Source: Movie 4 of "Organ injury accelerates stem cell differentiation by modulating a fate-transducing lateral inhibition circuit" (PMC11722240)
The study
The authors image the midgut (R4 region) inside living, feeding adult female flies through a window cut in the dorsal cuticle. They follow Notch signalling in single cells of healthy guts and of guts injured by feeding bleomycin.

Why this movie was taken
It is a zoomed single-cell example from a healthy, uninjured gut in a 3-day-old fly fed sucrose. NRE-GAL4, which responds to Notch activity, drives UAS-TransTimer: a destabilised GFP (matures in about 0.1 h, half-life about 2 h), reporting current Notch activity, and a stable RFP (matures in about 1.5 h, half-life about 20 h), reporting recent activity. Left panel: merge, GFP green and RFP magenta. Middle: GFP alone, inverted gray. Right: RFP alone, inverted gray. The cell to follow is the centermost GFP+ cell. Each frame is a projected confocal z-stack, 7.5 min apart, for 20.5 h (clock printed). Scale bar 5 µm.

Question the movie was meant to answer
How do the GFP and RFP signals of a single Notch-reporter cell in a healthy gut behave over about 20 h?

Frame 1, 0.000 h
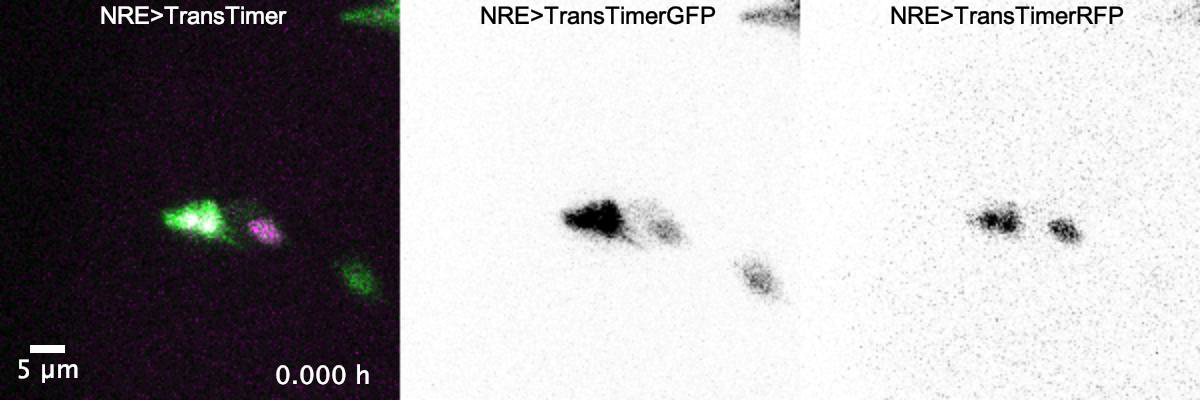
The adult fly midgut renews itself from stem cells scattered along the base of its epithelium. From other work, a stem cell presents Delta to a neighbour or daughter. The ligand frees Notch's intracellular domain, which acts with Su(H) to switch on target genes, and strong signalling commits the receiving cell, an enteroblast, to become an absorptive enterocyte. TransTimer reads this out per cell: destabilised GFP follows Notch activity over the past few hours, with an added lag because GAL4 must be made and lost [PMC6660218], while stable RFP accumulates a record of about a day. The movie asks how a single cell's signalling rises, holds or falls when no injury demands replacement cells.

The central cell is already signalling strongly: GFP fills its tapered body and a thin process, and RFP has built up in a compact region, probably the nucleus because the published timer proteins carry a nuclear localisation signal [PMC6660218], so activation began at least some hours ago. Its close neighbour holds nearly as much RFP but only faint GFP, which suggests Notch activity that has since declined; the two may be sisters, though no division has been seen. A more distant cell has weak GFP with almost no RFP, fitting recent onset or persistently low signalling. One frame cannot tell rising from falling activity.

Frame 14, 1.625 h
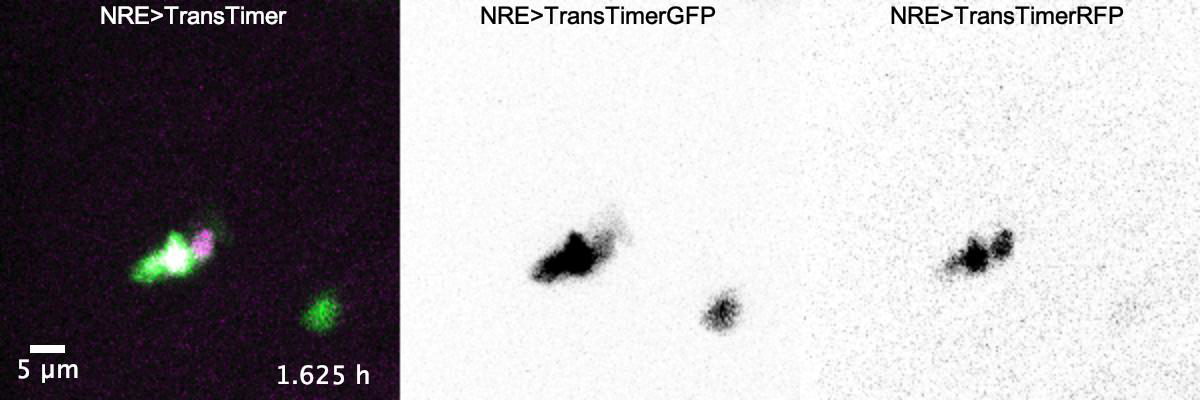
The central cell keeps its Notch response high. GFP still fills the body after 1.6 h, close to one GFP half-life, so reporter production is probably continuing, though the signal is saturated and could hide a modest rise or fall. Its RFP looks somewhat denser, as expected if protein made earlier is maturing and accumulating. The neighbour keeps its RFP with only faint GFP, still fitting past, weakened signalling.

The two cells also draw together: their RFP-rich regions close steadily from roughly 10 to 4–5 µm apart, while the distance to the far cell shrinks only about a tenth. That argues against simple tissue compression and suggests the cells move or reshape, although tilting in the projection could contribute. The central cell stretches into a lobed form, probably motile protrusion. Contact could permit Delta–Notch exchange, but GFP was high before the approach. The far cell looks rounder and brighter only at the end, too briefly to call activation.

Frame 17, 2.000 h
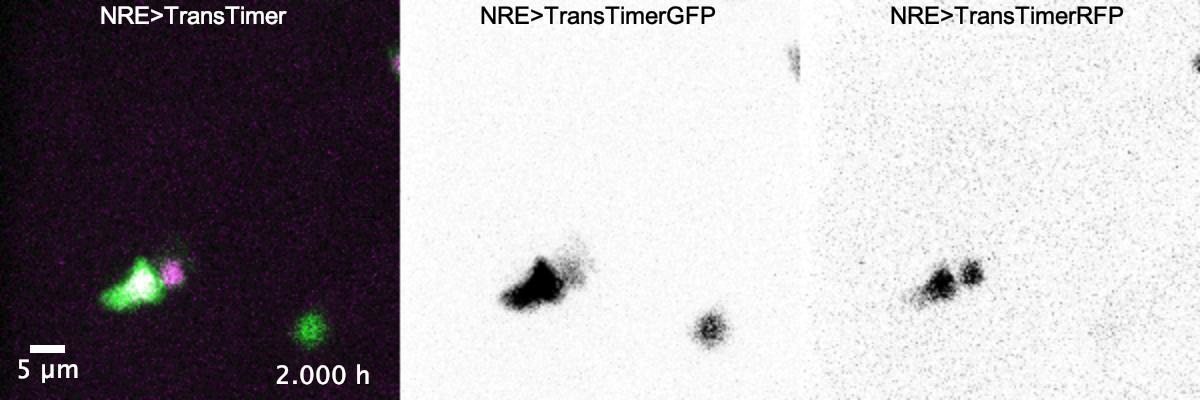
The central cell is still signalling strongly. Two hours in, about one GFP half-life, its GFP remains saturated through the body and tapered process, so continued reporter production is likely. Its RFP dips and recovers along with its neighbour's, which points to gut motion or imaging depth rather than protein turnover. The neighbour keeps its compact RFP and only a faint, process-like veil of GFP, so the two adjacent cells stay in different Notch states. Their approach has stopped: the RFP-rich regions hold about 4–5 µm apart, close enough for contact, though no membrane is marked to show it.

The tissue itself shifts, carrying all the cells the same way and bringing another cell, with RFP and weak GFP, into view. The far cell's distance grows back by about a tenth, so its earlier shrinkage was probably gut deformation. That cell's brightening persists: its GFP eases only slightly and stays about half again as bright as in the first hour, while its RFP is still barely detectable. GFP up with almost no RFP is what recent or rising Notch activity should give, although the rounder shape of the cell could also concentrate its GFP.

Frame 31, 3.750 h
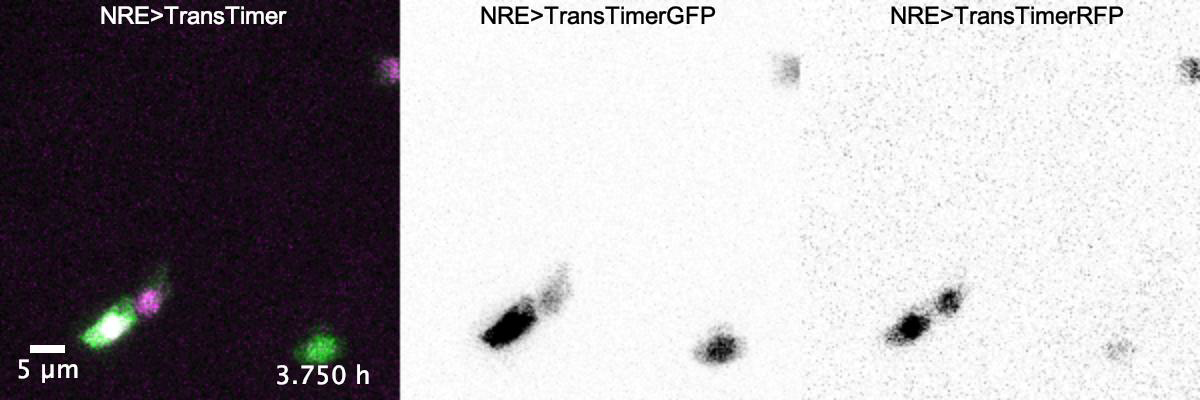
The central cell keeps its Notch response switched on. Nearly two GFP half-lives into the movie its body is still saturated, where shut-off of reporter production should have cut GFP to about a quarter. Residual GAL4 or saturation could still hide a modest decline. Its RFP stays dense. The neighbour's faint GFP also shows no clear fall, so it probably retains low reporter production, from weak Notch activity or lingering GAL4, rather than having stopped completely.

The pair reshapes while these states persist. The central cell draws in its lobe and tapered tail, mostly in the last quarter hour, becoming a compact spindle in line with its elongated neighbour. Their RFP centres spread unevenly from about 5 to 6–7 µm, so the earlier approach partly reverses without equalising their GFP.

The far cell holds the brighter GFP it gained near 1.5 h, about half again its level in the first hour. It dims in both reporters around 3.5 h and recovers within 15 min, which fits imaging depth. Its nuclear RFP, near background at the start, is now faint but visible in its brighter frames. RFP appearing after GFP is what maturing protein should do after recent onset of Notch signalling.

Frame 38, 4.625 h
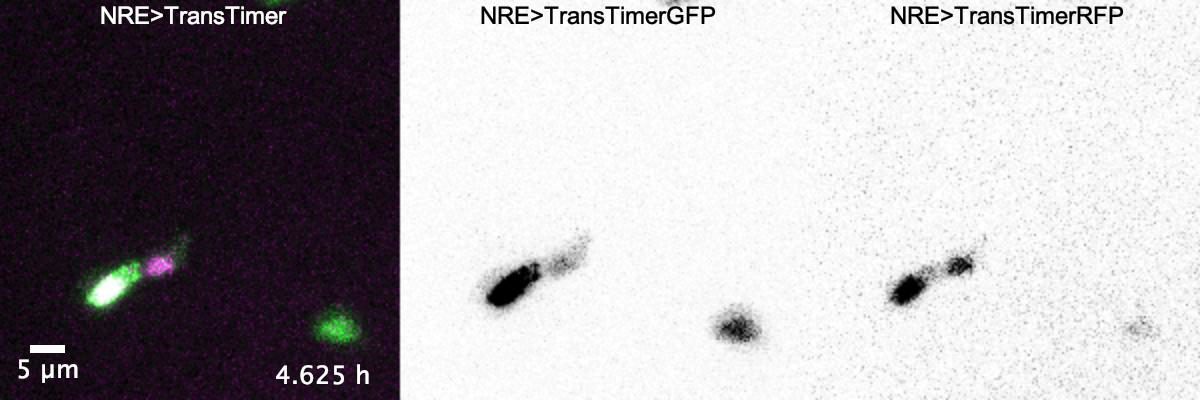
The central cell keeps its Notch response on. At 4.6 h, more than two GFP half-lives in, its body is still saturated. Without new synthesis GFP would be down to about a fifth, so reporter production has almost certainly continued, though lingering GAL4 could supply part of it. RFP stays dense.

The neighbour keeps only faint GFP. Its RFP dims within 15 min and partly recovers by the end, far too fast for a protein with a 20 h half-life, so the cell probably shifts in depth. The pair's RFP centres drift apart, from about 7 to 8 µm. The far cell also recedes by about a tenth, so gut stretch explains part of this, and local reshaping or tilt the rest. The central cell meanwhile narrows and tapers toward its neighbour.

The far cell's GFP is now nearly twice its level in the first hour, and its RFP, almost absent then, can be seen in every frame. Green rising first and RFP following favours a cell that has recently switched Notch signalling on and is strengthening it, rather than one signalling weakly but steadily, although depth still makes each frame flicker.

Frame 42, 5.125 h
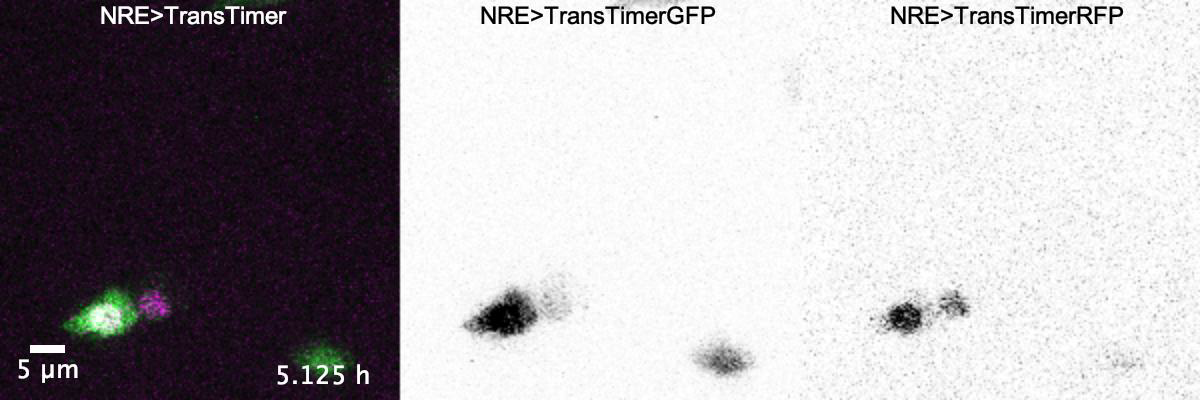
The central cell keeps its Notch response on while changing shape. It broadens from a narrow spindle into a teardrop, widest next to its neighbour and pointed at the far end, with most of the widening in the last quarter hour. Its GFP becomes grainier and less saturated as the body spreads. Fifteen minutes of decay at a 2 h half-life would remove only about 8%, and its RFP also looks less dense, so spreading or a shift in depth explains this better than Notch shut-off. RFP now forms a rounder core within the wider GFP-filled body, which supports a nuclear location.

The neighbour loses its thin process from view and rounds up, by retraction or tilt. Its GFP is fainter, but not yet a convincing decline. The pair's RFP centres close from about 8 to 7 µm, ending their slow separation.

The far cell brightens in both reporters at 4.75 h, then dims in both. These paired swings suggest depth changes, so the low RFP of this last frame does not count against accumulation.

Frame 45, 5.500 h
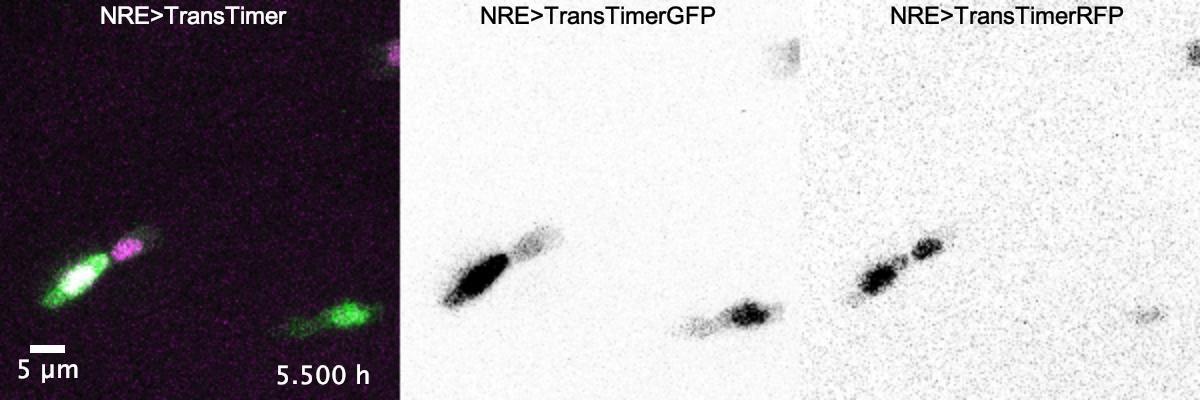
The central cell is still signalling strongly, and its recovery supports reading the earlier graininess as cell spreading or depth rather than Notch shut-off. Within about 15 min it narrows from a teardrop back to a spindle, and its GFP becomes saturated again as the body compacts. That is probably too fast for renewed transcription through GAL4 to account for it. RFP lengthens with the body in both paired cells, so their nuclei probably stretch along a shared axis. The neighbour's faint GFP process reappears, so its earlier rounding was probably tilt or transient. The RFP centres stay close, about 8 µm apart.

The far cell abruptly extends a tail toward the pair in the last 7.5 min, as its body jumps roughly 8 µm farther away. Gut stretch or motion during the scan fits such speed better than migration, though an anchored process is possible. Its GFP recovers to about twice its level in the first hour and its RFP stays visible, which keeps the case for rising Notch activity. The RFP-rich, weak-GFP cell seen earlier probably re-enters at the edge, consistent with past signalling.

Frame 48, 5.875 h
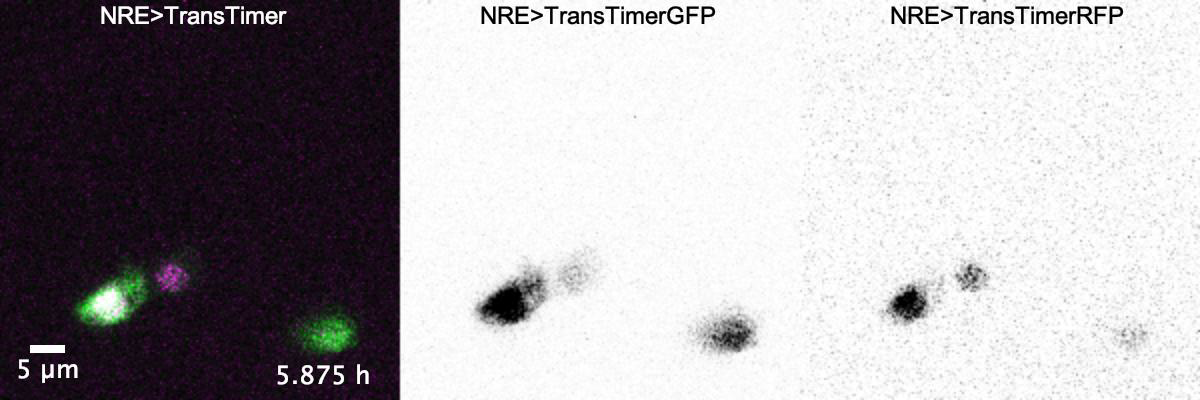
The central cell keeps its Notch response on. Nearly three GFP half-lives into the movie, decay alone would leave about 13% of its starting GFP, yet its core is still saturated, so continued production is the simplest reading. Both reporters thin slightly at 5.75 h and recover in the next frame, which points to imaging depth rather than signalling.

In that last 7.5 min the spindle broadens again, with a grainier GFP lobe facing the neighbour while RFP rounds into a compact core. This probably shows cytoplasm spreading beside a rounding nucleus, though tilt could contribute. The neighbour also rounds and dims in both reporters, so its fainter GFP does not establish further Notch decline. The pair's RFP centres separate from about 8 to 10 µm.

The far cell's tail vanishes and its 8 µm displacement reverses within one frame, so both were probably gut motion rather than process extension. Its RFP brightens to its clearest yet, then fades alongside GFP as a depth change would make it. Even so dimmed, it remains above the trace of the first hour.

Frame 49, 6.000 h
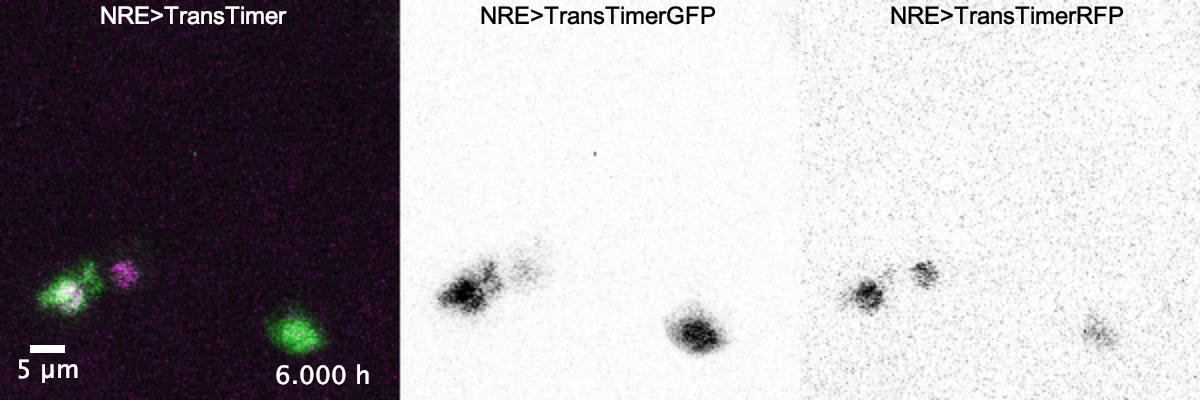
The central cell probably remains Notch-active, although its GFP is now less saturated and grainy. Decay at a 2 h half-life could remove only about 4% of GFP in 7.5 min, and the long-lived RFP thins at the same time, so a change in depth or cell shape explains the dimming better than Notch shut-off. Only persistent GFP loss with stable RFP would suggest declining signalling.

The lobe facing the neighbour becomes narrower and more distinct from the main body while RFP stays mostly in the compact core. This fits cytoplasm extending from around a nucleus, though active protrusion is not established. The pair's RFP centres close from about 10 to 9 µm, partly reversing their recent separation, and the neighbour keeps RFP with very faint GFP.

All three cells shift together by roughly 5–7 µm, consistent with gut motion. The far cell brightens in both reporters as the central cell dims in both, which could reflect tissue tilt, so this one step says little about its signalling. The longer comparison says more: its GFP is well above its first-hour level and its RFP, then almost absent, is distinct.

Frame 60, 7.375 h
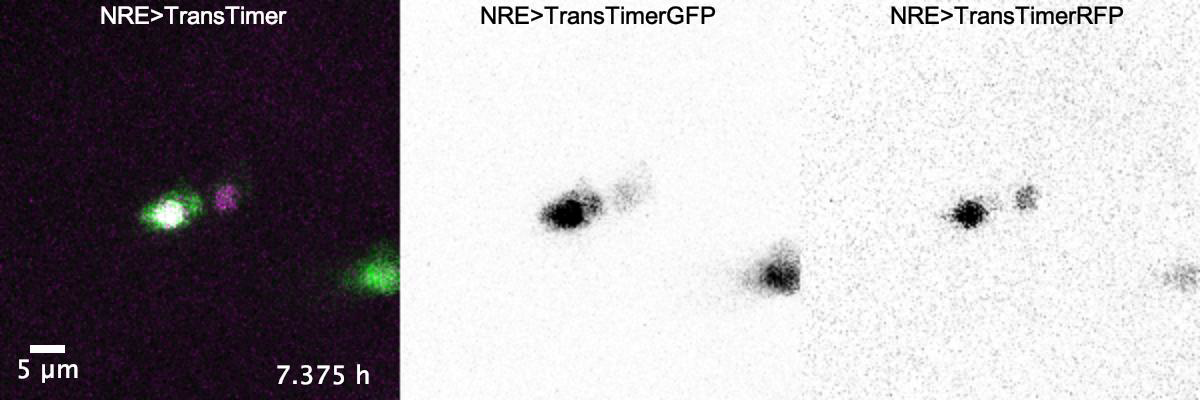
The central cell is still Notch-active, and its recovery confirms that the dimming at 6 h was not shut-off. By 6.5 h its GFP core is saturated again, and at 7.4 h it remains so. Almost four GFP half-lives have passed, enough to leave about 8% of the starting protein without new synthesis, so production must be continuing. The saturated part of the cell is smaller than in the first five hours, so a modest easing of signalling cannot be excluded. GFP and RFP dip together at 6.9 and 7.25 h, which fits depth. A grainier lobe facing the neighbour persists beside the compact core. The pair stays about 8–9 µm apart even as gut motion carries both roughly 12 µm in the last 15 min.

The neighbour's Notch response is running down. Its GFP is about half what it was in the first hour at a similar distance from the central cell, so overlap with that bright cell does not explain the loss. Its RFP has fallen too while the central cell's has not. GFP is falling far more slowly than a 2 h half-life, which suggests dwindling production rather than abrupt shut-off.

The far cell goes the other way. Its GFP is nearly double and its nuclear RFP several times that of the first hour, so its Notch signalling has probably risen.

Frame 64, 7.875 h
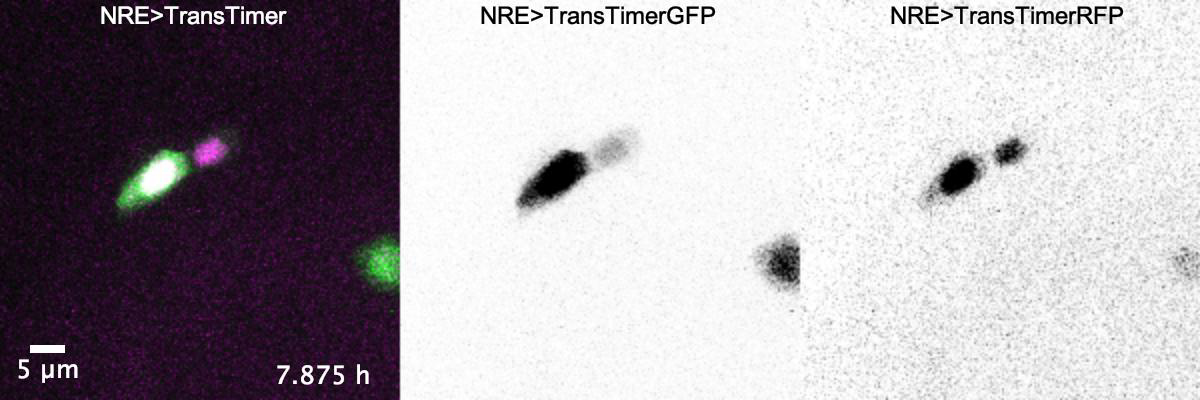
The central cell keeps its Notch response on. Nearly four GFP half-lives into the movie, its body is still saturated, where decay alone would leave about 7%. For most of this half hour the cell holds a dense core with a grainier GFP lobe facing its neighbour. In the last 7.5 min GFP fills the whole body, which lengthens from about 9 to 12 µm into a tapered spindle.

The neighbour brightens in both reporters in that same step. RFP takes about 1.5 h to mature, so a new Notch pulse cannot explain this; a better view of the pair in depth probably can, and it may also reveal the tail. Faint RFP now trails into that tail, so RFP is concentrated around the nucleus but not confined to it. The pair stays 8–9 µm apart, its GFP still unequal.

Gut motion carries the far cell out of view and back, with GFP and RFP little changed.

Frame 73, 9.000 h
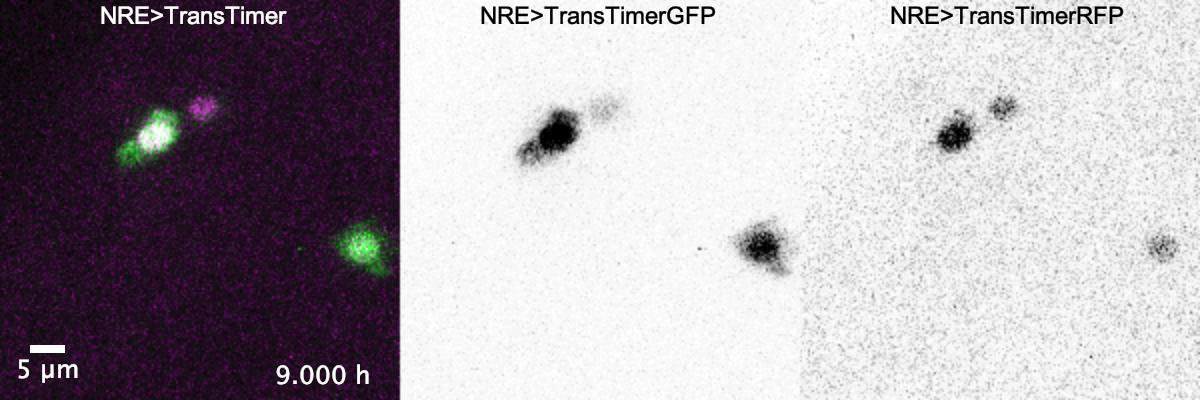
The central cell keeps its Notch response on, now 4.5 GFP half-lives into the movie. Decay alone would leave about 4% of its starting GFP, yet its core is still nearly saturated. The deepest dip so far comes at 8.1 h, when almost no GFP is saturated and RFP halves within 15 min in both paired cells; both reporters recover in the next frame. Such a shared, reversible loss of a 20 h protein is a change in depth, not a Notch pulse. A weaker dip at 8.4–8.6 h behaves the same way. The thinner process pointing away from the neighbour shortens at 8.75 h and reappears as a lobe by 9 h, with RFP concentrated in the rounder, probably nuclear, core. The pair's RFP centres fluctuate between about 7 and 10 µm apart.

The neighbour's GFP ends near half of its first-hour level, in keeping with its slow decline.

The far cell gains a denser GFP core and a compact RFP spot that persists from about 8.4 h, far above the trace it began with. The central cell's RFP returns to its usual level over the same time, so tilt that favours the far cell is a poor explanation. Its Notch activity is probably rising, with RFP accumulating behind GFP.

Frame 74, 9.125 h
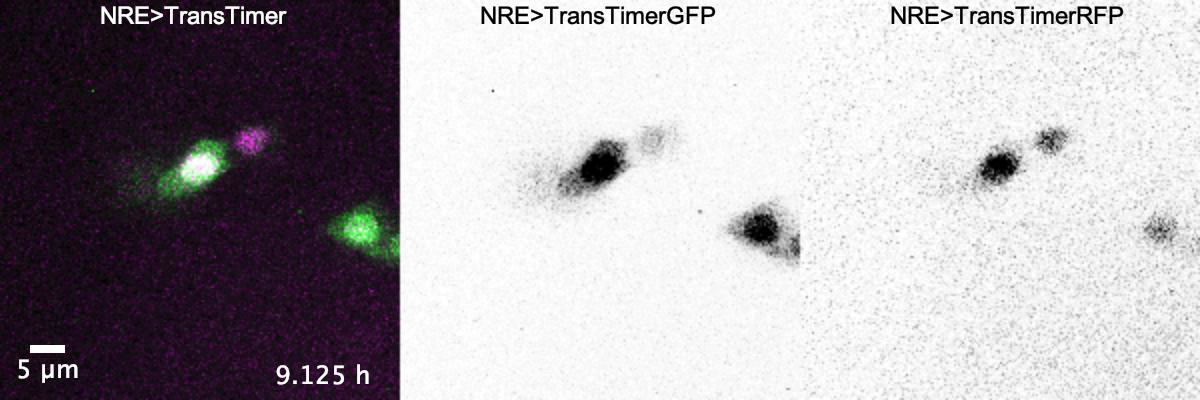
The central cell stays Notch-active, with no sign of a switch in either paired cell. Its GFP core remains saturated and its RFP dense, while the lobe pointing away from the neighbour broadens and merges with the body into a tapered spindle. A faint GFP haze now lies beyond that end. It could be a thin process, an out-of-focus cell or motion smear, so I would not call it protrusion yet. The neighbour keeps compact RFP and a weak GFP veil, and the RFP centres stay 8–9 µm apart.

The gut moves much more than the signals change. The pair shifts about 8 µm together while the far cell moves only about 3 µm, shortening their separation from roughly 35 to 25 µm. Muscle contraction or folding probably causes this.

The far cell keeps its RFP spot while the pair's RFP holds or recovers slightly, which modestly weakens the tilt explanation and favours real accumulation. GFP beside it at the field edge may be its process or another Notch-responsive cell.

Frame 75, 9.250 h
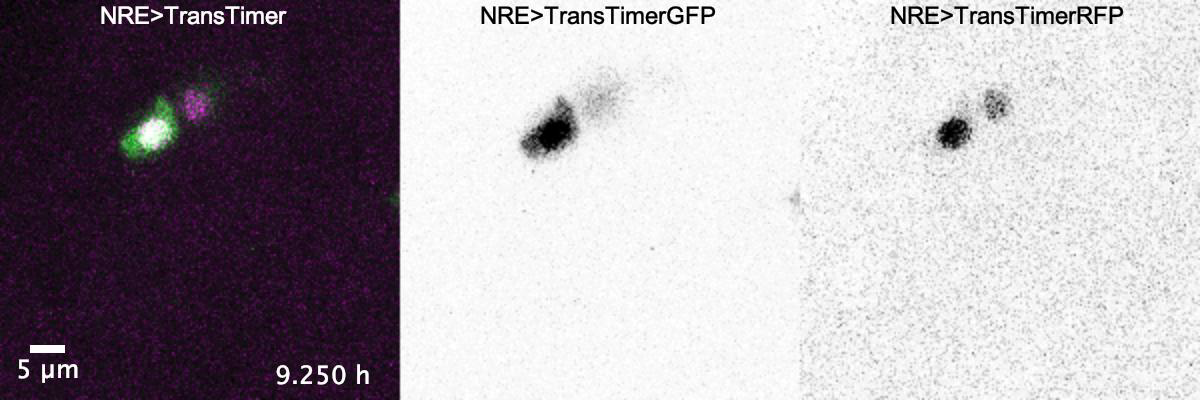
The central cell stays Notch-active through what looks like a stretch of the gut after its earlier shortening. The pair moves about 8–9 µm together while the far cell leaves view in the other direction. If the trace of GFP at the field edge is that cell, its separation from the central cell has returned from about 25 to at least 35 µm, the spacing before 9.1 h. Such a fast reversal fits muscle contraction and relaxation, not cell migration. The far cell's disappearance therefore says nothing about its signalling, and its RFP accumulation cannot be followed here.

The central cell compacts around its saturated core and sends a short GFP point toward its neighbour, while the haze beyond its other end disappears, so that haze was probably smear or out-of-focus signal. RFP eases slightly in both paired cells as the neighbour's GFP spreads into a faint, broad veil. A small shared change in long-lived RFP within 7.5 min suggests depth or tilt, not altered Notch activity. Their RFP centres lie about 7 µm apart, slightly closer.

